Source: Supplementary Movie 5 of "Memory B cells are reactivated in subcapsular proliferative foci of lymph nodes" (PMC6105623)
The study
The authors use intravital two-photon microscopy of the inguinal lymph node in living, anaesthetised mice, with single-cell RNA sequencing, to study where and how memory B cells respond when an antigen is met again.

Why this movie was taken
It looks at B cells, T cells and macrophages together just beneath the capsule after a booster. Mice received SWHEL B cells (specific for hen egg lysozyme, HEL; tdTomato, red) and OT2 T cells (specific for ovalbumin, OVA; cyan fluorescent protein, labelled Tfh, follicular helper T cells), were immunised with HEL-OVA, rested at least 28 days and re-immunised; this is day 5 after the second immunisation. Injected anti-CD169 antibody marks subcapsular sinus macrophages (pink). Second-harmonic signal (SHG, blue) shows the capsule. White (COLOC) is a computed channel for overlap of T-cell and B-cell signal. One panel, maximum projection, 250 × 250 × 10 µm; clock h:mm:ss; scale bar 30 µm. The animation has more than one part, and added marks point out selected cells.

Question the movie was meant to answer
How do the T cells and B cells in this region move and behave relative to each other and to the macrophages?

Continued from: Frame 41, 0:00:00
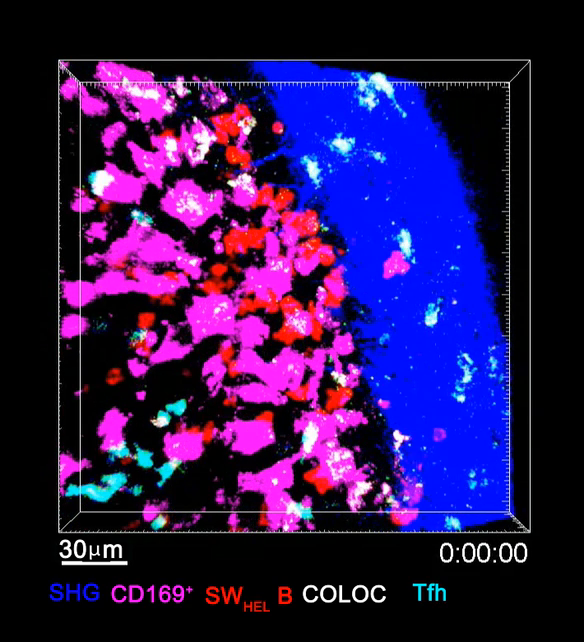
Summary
The subcapsular rim of the boosted lymph node works as a meeting place: CD169⁺ macrophages form a fairly stable scaffold, and lymphocytes crawl over it. In other work, these macrophages display lymph-borne antigen, and B cells that take it up present peptide to T cells for help; the movie shows only proximity and movement. At 0:00 SWHEL B cells are packed among macrophages near the capsule, while T cells form mainly a loose deeper group. T cells then make brief visits to B cells and macrophages (0:00–11:07), often parting within a minute or two. From about 12:25 one T cell stays beside B cells near the capsule for roughly 13 minutes, moving with them at 13:44. T cells gather on B cells around a deeper macrophage (19:37–22:53), then partly disperse by 25:29. B cells reshape and regroup. One arrowed B cell, probably in the sinus, rounds up at about 13:00 and leaves along the capsule (18:57–24:11). CD169 and B-cell areas fall by about a third, partly perhaps through depth drift. The sequence then replays with one T cell's path drawn.

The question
Largely answered for movement. T cells are the more motile partners, switching among B cells and macrophages within minutes (6:32, 11:07, 24:11), but one stays beside B cells near the capsule (12:25, 17:39, through 25:29). The T-cell path drawn in the replay combines both: it leaves one macrophage by 17:39, reaches B cells on the next by 19:37, crosses it (to 20:55), probably lies against a B cell until 22:53, then goes back across the macrophage. B cells cluster, stretch and crawl among macrophages that mostly shift by no more than about 5 µm. The movie therefore shows mixed scanning and longer association in the macrophage zone. It does not show antigen transfer, synapses or delivered help: the slab is a projection, T cells over macrophages look like COLOC, and there is no non-cognate comparison.

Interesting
1. One macrophage near the capsule keeps B cells around it from 0:00 to 17:39 and at 25:29, although its collar loosens. It may display antigen or adhesion ligands. The association is fairly clear, the cause unknown. Fluorescent antigen, with non-HEL-specific B cells as controls, would test it.

2. The arrowed B cell stays within roughly 10 µm from 6:32 to 17:39, becoming round on the way, then makes two steps of 22–23 µm in 40 seconds (33–35 µm/min) and leaves along the capsule. Detachment into sinus lymph is the best reading; in other work, memory B cells enter this sinus [PMC9072412] and lymphocytes that lose adhesion there are carried off [PMC5017864]. A change of cell at 18:57 is possible, as it fades just before. A lymph tracer, sparse labelling and faster imaging would settle it.

3. T cells over macrophages look COLOC-positive without a distinct B cell. The drawn T-cell path also changes to the COLOC shade wherever it crosses macrophages or B cells, so simple mixing of displayed signals can explain this. Fixed speckles inside macrophages still need their own source, perhaps autofluorescence or ingested lymphocyte material. Separate channels, single slices and mice without fluorescent lymphocytes would test both.

